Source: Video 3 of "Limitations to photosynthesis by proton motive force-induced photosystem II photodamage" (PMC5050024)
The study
The authors made Arabidopsis thaliana lines (minira) in which a knockout of the chloroplast ATP synthase γ-subunit ATPC1 is complemented with mutated versions of it, to vary proton efflux from the thylakoid lumen, and test how this affects photosynthesis and photosystem II (PSII).

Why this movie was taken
It is day three of a three-day whole-plant chlorophyll fluorescence screen (day one constant light, day two sinusoidal). Over a 16 h photoperiod, white light rises from 39 µmol photons m⁻² s⁻¹ to midday and falls again, interrupted by brief steps to brighter light; at midday it alternates between 500 and 1000. Three-week-old plants are shown in a labelled 4 × 4 grid: wild type (Ws-2) top left, then 15 minira lines (first number, mutation; second, independent transformation). False colour gives PSII quantum efficiency (ΦII), calculated from fluorescence at the end of each light step: magenta high, blue low. The printed clock runs from 06:17 to 21:57 over 64 frames. No scale bar.

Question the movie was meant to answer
How does PSII efficiency behave through a day of fluctuating light, and does it differ between wild type and the mutant lines?

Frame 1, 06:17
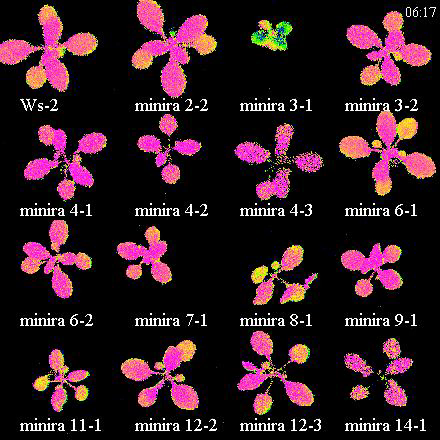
Each rosette is running the light reactions in its leaf chloroplasts. Photosystem II (PSII) uses absorbed light to split water and pass electrons toward photosystem I, while protons build up in the thylakoid lumen. They leave through ATP synthase, whose rotating γ-subunit couples their exit to ATP production. From other work, slower efflux raises the proton motive force. The acidified lumen then triggers photoprotective heat dissipation (qE) and slows electron flow at cytochrome b6f. The minira lines alter γ, so the fluctuating day will test whether changed efflux compromises PSII when light jumps.

In dim dawn light, PSII reaction centres should be mostly open, and ΦII is indeed high in wild type and most mutants, so most γ mutations cost little PSII efficiency under weak light. Minira 3-1 is the exception: its tiny rosette already has low, patchy ΦII. Dim light alone is unlikely to cause this. The companion recording of day one shows a similar deficit at its first time point, so poorly developed chloroplasts or too little working ATP synthase are likelier causes than damage from the previous two days. Minira 8-1 is mildly lowered in some leaves. In several plants, including wild type, the small round outer leaves, probably cotyledons, run below the younger leaves, suggesting an age effect. Speckling in 4-3 and 14-1 probably reflects weak fluorescence, making their values less certain.

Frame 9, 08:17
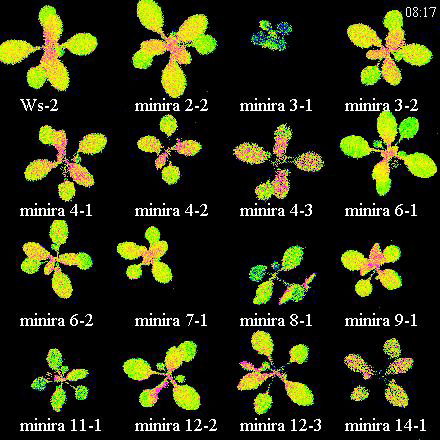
As the morning light strengthens, absorbed energy outpaces the electron transport chain, so PSII centres close and lumen acidification probably adds qE. ΦII falls in every rosette, wild type included, but not steadily: it dips at 06:27, 06:57, 07:27 and 07:57, each time deeper, and partly rebounds within 20 minutes, consistent with brief bright steps. Such quick recovery points to reversible centre closure and qE rather than new PSII damage, though ΦII alone cannot separate the two.

Young central leaves hold higher ΦII than outer leaves and cotyledons, strengthening the age effect.

Minira 11-1, close to wild type in its true leaves at dawn, now falls clearly below it, as does 8-1, so their deficits grow with light, as expected if slow proton efflux strengthens lumen acidification. Minira 3-1 sinks further, while its sister line 3-2 tracks wild type; the mutation alone therefore does not explain 3-1, and transgene expression may differ.

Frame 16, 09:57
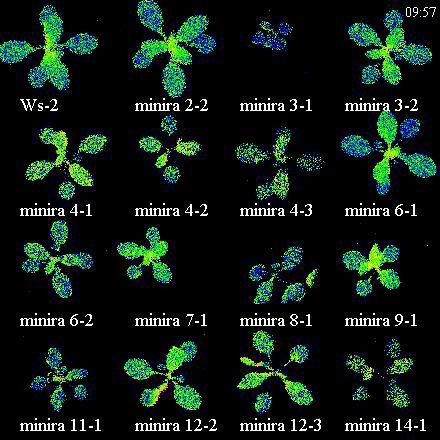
Each brief bright step again drives excitation beyond what the electron transport chain can carry away, so PSII centres close and qE probably rises. ΦII falls in every rosette at 08:27, 08:57, 09:27 and 09:57, with the dips deepening. It rebounds within 20 minutes after the first three, so most of the loss is quickly reversible. The recovered level slips only slightly by 09:47, which rising background light could explain without damage.

The bright step at 09:57 lowers wild type enough to narrow its gap with the mutants. The recovery at 09:47 separates them better: 3-1, 8-1 and 11-1 stay low, and both 6-1 and 6-2 lag mildly. This fits stronger qE or slower relaxation, or a standing PSII deficit in 3-1. Most other lines, including 4-1 and 9-1, rebound as wild type does.

Narrow, apparently edge-on leaves in 8-1, 12-2 and 12-3 keep high ΦII, probably because they intercept less light; leaf angle and shading may therefore contribute to the earlier "age effect".

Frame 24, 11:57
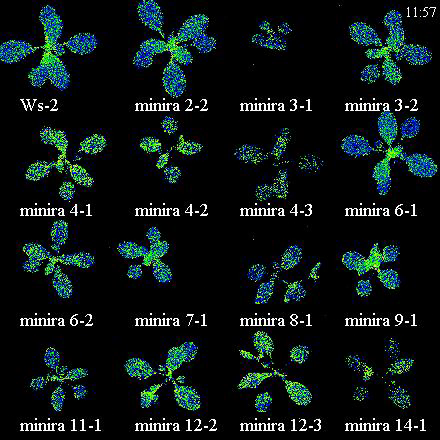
Approaching midday, the bright steps probably push electron transport close to its limit, so more PSII centres close and qE takes a larger share of the absorbed energy. ΦII falls in every rosette at 10:27, 10:57, 11:27 and 11:57, when wild-type blades drop below their 09:57 level. Young central leaves still hold the highest values, clearest in wild type and 6-1. The edge-on leaves of 8-1, 12-2 and 12-3 also lose much of their advantage, so low light interception no longer protects them fully.

Wild type regains most of its ΦII by 11:17, 20 minutes after the 10:57 dip, so most of that loss is reversible. Its recovered level slips between 10:17 and 11:47. Rising background light could explain this, but the companion qI recording of these plants shows that slowly relaxing quenching has also built up in wild type since dawn.

Recovery again separates the lines: 3-1 barely rebounds, 8-1 and 11-1 do so partially, and both 6-1 and 6-2 lag. Minira 4-1 and 4-2 recover at least as well as wild type, so altering γ does not necessarily lower PSII efficiency.

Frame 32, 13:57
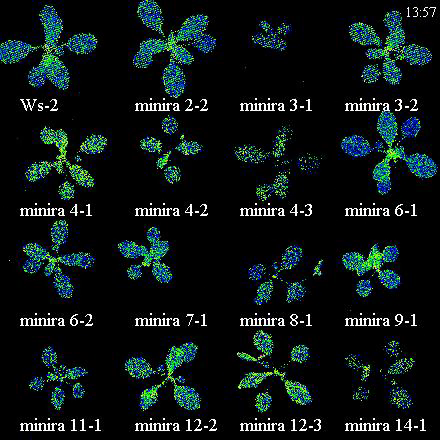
Wild-type PSII meets the day's strongest light without visibly losing its ability to recover. At midday the light doubles from 500 to 1000; if the electron transport chain is already near saturation, extra photons cannot drive proportionally more PSII turnover, so centres close, qE probably rises and ΦII falls. Every rosette dips at 12:27, 12:57, 13:27 and 13:57, with wild-type dips much like that at 11:57. Wild type rebounds to almost the same level at 12:17, 12:47, 13:17 and 13:47, which argues against photodamage still accumulating.

The mutants diverge mainly in the dimmer phases. Minira 3-1 stays low throughout, consistent with lasting PSII damage or sustained dissipation. Minira 8-1 and 11-1 keep a steady deficit, no worse at 13:47 than at 12:17. In 6-1, outer leaves lag while the centre recovers, so the defect appears strongest in older tissue; 6-2 lags by a similar amount overall. ΦII cannot distinguish sustained qE from photoinhibition, but the companion qE recording shows 8-1, 11-1 and 3-1 holding more qE than wild type in the dimmer light, as slow proton efflux would predict. Minira 4-1, 4-2 and 12-3 still recover to or above wild-type ΦII.

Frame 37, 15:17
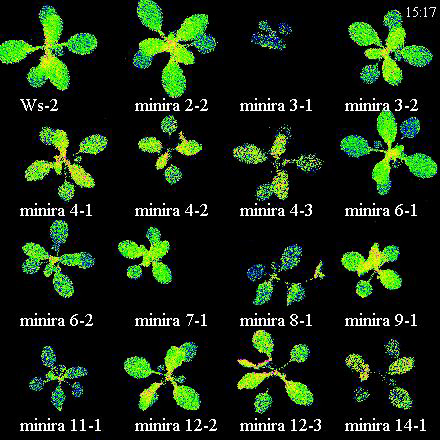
Past midday, PSII in wild type is still switching reversibly between two states. Bright light closes reaction centres and probably adds qE, so every rosette dips at 14:27 and 14:57. Dimmer light lets centres reopen and qE relax, and wild-type leaf blades are again well recovered at 14:17, 14:47 and 15:17. That argues against PSII loss building up there over these hours.

The sensitive lines neither collapse nor catch up. Recovered ΦII in 8-1 is unchanged from 14:17 to 15:17, and in 11-1 it slips only slightly, while both stay far below wild type. A stable deficit fits dissipation that is held between bright steps better than damage that mounts with each one, although ΦII cannot exclude damage balanced by repair. Minira 6-1 and 6-2 share a smaller, equally steady lag. Minira 3-1 hardly responds, so its PSII deficit appears sustained.

Age matters too: small round outer leaves of wild type, 2-2 and 3-2, probably cotyledons, still lag behind younger blades at 15:17. Minira 4-1, 9-1 and 12-3 still recover to wild-type levels or above, so the defect remains line-specific.

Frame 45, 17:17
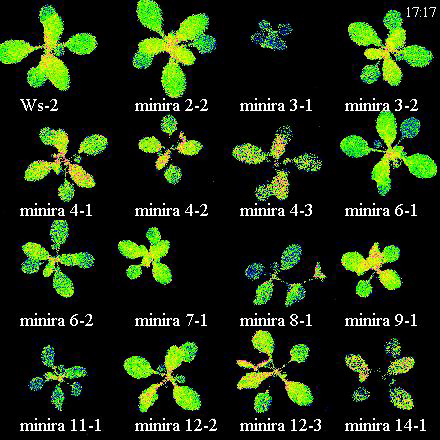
As the afternoon light fades, electron transport probably copes better with the excitation reaching PSII. More centres stay open in the dimmer phases and less lumen acidification is needed to hold qE, so wild-type ΦII is higher at 17:17 than at 15:17. Bright steps still overload the chain: every rosette is low at 15:27, 15:57, 16:27 and 16:57, yet wild type rebounds by 16:17 and 17:17, again arguing against much lasting PSII damage.

Some of the mutants' midday loss now proves reversible, but the lines rise in parallel with wild type rather than catching up. Minira 6-1 and 6-2 both improve yet stay the same small step below it, and the small round outer leaf of 6-1 stays low. Minira 8-1 and 11-1 gain about as much as wild type and so remain well below it; the companion recordings show both qE and slowly relaxing qI above wild type in them, so held dissipation and photoinhibition could each contribute. Minira 3-1 barely responds even in weaker light, strengthening the case for a lasting deficit. Minira 4-1 and 9-1 again match or exceed wild type.

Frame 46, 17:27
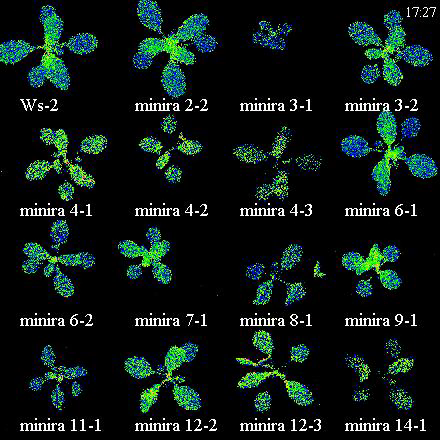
Within ten minutes, a bright step has again pushed PSII excitation beyond what the electron transport chain can carry away. Reaction centres close, qE probably rises, and ΦII falls across every wild-type blade. Even as the background light fades, wild type has no spare capacity for such a step. The earlier dips reversed within about 20 minutes, so this one probably reflects regulation more than new damage, but recovery is not yet visible.

The size of the fall differs between lines. Minira 3-1, 8-1 and 11-1 drop less because they were already low, so their gap to wild type narrows. The outer blades of 6-1, which lagged slightly before the step, fall about as low as wild type's while its centre stays higher, again pointing to older tissue as the limited part. Minira 4-1, 12-3 and the centre of 9-1 keep relatively high ΦII. In 4-1 and 12-3 this probably means fewer closed centres rather than less qE, because the companion qE recording shows their mature blades dissipating no less than wild type's at this step. Heavier speckling makes 4-1 less certain.

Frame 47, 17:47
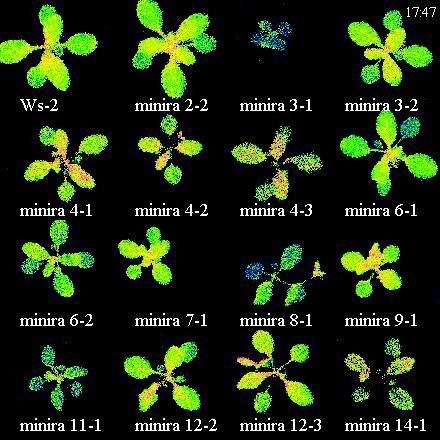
PSII recovers quickly once the bright step ends: centres reopen and qE probably relaxes, so wild-type ΦII rises strongly across its blades within 20 minutes. That confirms the 17:27 dip was mostly regulation, because replacing damaged PSII typically takes longer, from tens of minutes to hours.

With the step over, the lines separate again. Minira 3-1 stays low apart from slight gains in a few leaves, consistent with a sustained deficit. Minira 8-1 and 11-1 recover only partly, and one round outer leaf of 8-1 remains very low; slowly relaxing qE or photoinhibition could explain either line. The outer blades of 6-1 rebound but stay somewhat below wild type's, and its round leaf again lags, as do probable cotyledons in wild type, 2-2 and 3-2.

True leaves in all three 4-series lines match or exceed wild type, suggesting a shared effect of that mutation, though 4-3 is noisy. Higher ΦII means better efficiency per absorbed photon, not necessarily more total photosynthesis in these smaller rosettes.

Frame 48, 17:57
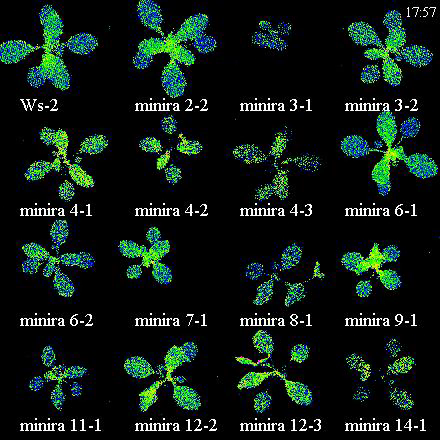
A new bright step has again given PSII more excitation than the electron transport chain can use. Centres close and qE probably rises, undoing the recovery of ten minutes earlier: ΦII falls across the blades of wild type and nearly every mutant. A loss this fast and widespread, repeating one that reversed by 17:47, points to regulation rather than new damage, though its recovery is not yet visible.

Young central tissue in wild type, 2-2, 6-1 and 9-1 keeps more ΦII than the outer blades, while probable cotyledons fall lowest; younger leaves may have more electron transport capacity or absorb less light. The narrow leaf of 12-3 stays among the highest, supporting low light interception.

Minira 4-1 and 4-2 fall clearly but parts of their true leaves stay above wild type, so their advantage shrinks without vanishing. Minira 3-1, 8-1 and 11-1 change least, having recovered little. As in the earlier bright steps, speckling affects every rosette, wild type included, making small differences between lines unreliable.

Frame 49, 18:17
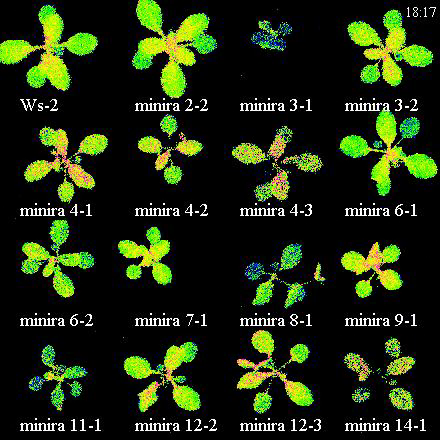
Wild-type PSII has again shed the bright-step limitation: as excitation falls, electron transport drains the closed centres and qE probably relaxes as lumen acidity declines. ΦII rises strongly across every wild-type blade within 20 minutes, and even its probable cotyledon recovers substantially, supporting regulation rather than lasting damage as the cause of the 17:57 dip.

The same dimming exposes uneven recovery. Minira 3-1 gains only in small upper leaves while its larger ones stay low. In 8-1 and 11-1, blades recover partly but one round outer leaf remains very low, and the young centre of 11-1 does better, so slow qE relaxation or photoinhibition may be concentrated in older tissue. Outer blades of both 6-1 and 6-2 lag slightly behind wild type, as in earlier dimmer phases, supporting a mild shared effect of that mutation.

All three 4-series lines regain ΦII above wild type in parts of their true leaves, as does 9-1. Fewer closed centres are the likelier reason in the 4-series, since the companion qE recording shows these lines retaining about as much qE as wild type; 4-3 remains noisy.

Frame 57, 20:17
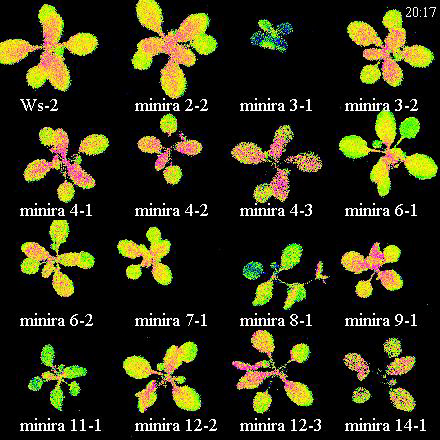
Evening dimming lets electron transport keep pace with PSII excitation, so more centres stay open and less qE is probably needed. ΦII still drops in nearly every rosette at 18:27, 18:57, 19:27 and 19:57, but the dips become shallower. Wild type rebounds higher at 19:17 and again at 20:17, when even its probable cotyledons are well recovered. Most of its daytime loss was therefore reversible rather than destroyed PSII. The companion qI recording agrees: slowly relaxing quenching fades in wild type over these two hours.

Minira 8-1 and 11-1 also climb, yet stay below wild type, lowest in their round outer leaves. Deficits persisting in weaker light could reflect slowly relaxing dissipation or unrepaired photoinhibition. Minira 3-1 gains in its small upper leaves and part of its lower tissue while its larger leaves stay low, so it rises with wild type without closing the gap. Minira 6-2 keeps its slight deficit, but the outer blades of 6-1 now fall further behind, so the shared mutation explains only part of the 6-1 lag. Minira 7-1 and 12-2, level with wild type earlier, end just below it.

The 4-series true leaves, the centre of 9-1 and the narrow leaf of 12-3 remain highest.

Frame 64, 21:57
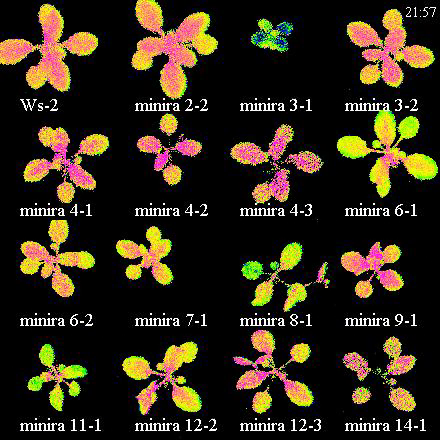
As light nears its dawn level, electron transport carries away most of the excitation PSII absorbs, even during brighter steps. ΦII dips in wild type at 20:27, 20:57, 21:27 and 21:57, but from a rising base: it peaks at 21:47, close to its dawn level, and at 21:57 is still above its 20:17 recovered level. Wild-type PSII therefore ends the fluctuating day largely functional, with most losses reversible.

Minira 8-1 and 11-1 also peak at 21:47, but remain clearly below wild type, and the larger leaves of 3-1 stay very low. The companion recordings show almost no qE by now except in 3-1. Slowly relaxing qI persists in the larger leaves of 3-1 and a round leaf of 8-1, favouring photoinhibition there; in the true-leaf blades of 8-1 and 11-1 it is near wild type, so closed centres may contribute more. Slow proton efflux might cause damage if the electrical part of the proton motive force promotes charge recombination and singlet oxygen formation; a review attributes raised proton motive force and PSII photoinhibition in minira mainly to that part [PMC9174948].

Minira 6-2 finishes slightly below wild type, 6-1 further, and 7-1 and 12-2 also end below it. Minira 4-1 to 4-3 and 9-1 finish as high as wild type or higher.

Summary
Photosystem II (PSII) feeds electrons into a chain that also loads the thylakoid lumen with protons, which leave through ATP synthase. When light exceeds the chain's capacity, PSII centres close and lumen acidity probably triggers heat dissipation (qE); both lower ΦII. In dim light at 06:17, ΦII was high in nearly every rosette; only minira 3-1 was strongly impaired. Bright steps then lowered ΦII twice an hour, to deep dips by 11:57 and through the midday alternation. Wild type rebounded within about 20 minutes each time, too fast for extensive PSII repair. Its recovered level sank through the morning, stayed flat across midday, rose by 17:17, and by 21:47 was close to dawn. Minira 8-1 and 11-1 lagged in the dimmer phases and finished well below their dawn state. Minira 6-1 and 6-2 lagged mildly and equally from mid-morning until evening, when 6-1 fell further behind. Minira 7-1 and 12-2 slipped below wild type only late. Minira 3-1 stayed low at midday and returned only to about its poor dawn level. The 4-series and 9-1 matched or exceeded wild type.

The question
The movie answers partly. It clearly shows ΦII falling in bright steps and recovering in dimmer light (17:17, 17:57, 18:17), and ending high in wild type at 21:47. It also shows line differences, best seen in recovered phases (09:47, 14:47, 17:17) and at day's end: 3-1, 8-1 and 11-1 lower, 6-series mildly lower, 4-series and 9-1 equal or higher. It cannot say why: ΦII does not separate centre closure, qE and photoinhibition, proton efflux is not measured, and each line is one rosette. Companion recordings of these plants help. At midday 3-1, 8-1 and 11-1 hold more qE between bright steps and more slowly relaxing qI than wild type. Wild type also builds up qI by midday and loses it by evening. The smooth light of day two gave a similar midday ranking, but 6-1, 7-1 and 12-2 ended that day nearer wild type. Fluctuation may therefore have added to their late loss, although accumulated exposure is not excluded.

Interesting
1. Leaves of one rosette differ. At 17:17, the centre of 6-1 stays high while outer blades lag, a difference much smaller by 21:47, and a round leaf of 8-1 is very low all day and still shows high qI at its end. Older chloroplasts may repair PSII more slowly, or young leaves may intercept less light. The pattern is clear, the cause uncertain. Test dark-recovered Fv/Fm by leaf age under equal absorbed light, with and without lincomycin to block repair.

2. Sister transformants diverge: 3-1 is tiny and impaired from the first recording of day one, 3-2 nearly wild type. Minira 6-1 lags behind 6-2 only in the evening. Transgene expression or insertion site could explain this. I am confident of the 3-series difference, less so of the 6-series. Immunoblot ATPC1, measure proton conductivity by electrochromic shift, and compare more transformants.

3. The 4-series and 9-1 often exceed wild type. In the 4-series this is not through less qE, which is at least as high as in wild type during bright steps, so they may keep more centres open or absorb less light. Confidence is moderate, given speckling, especially in 4-3. Measure absorptance, centre openness (qL), conductivity and CO₂ uptake in replicates.

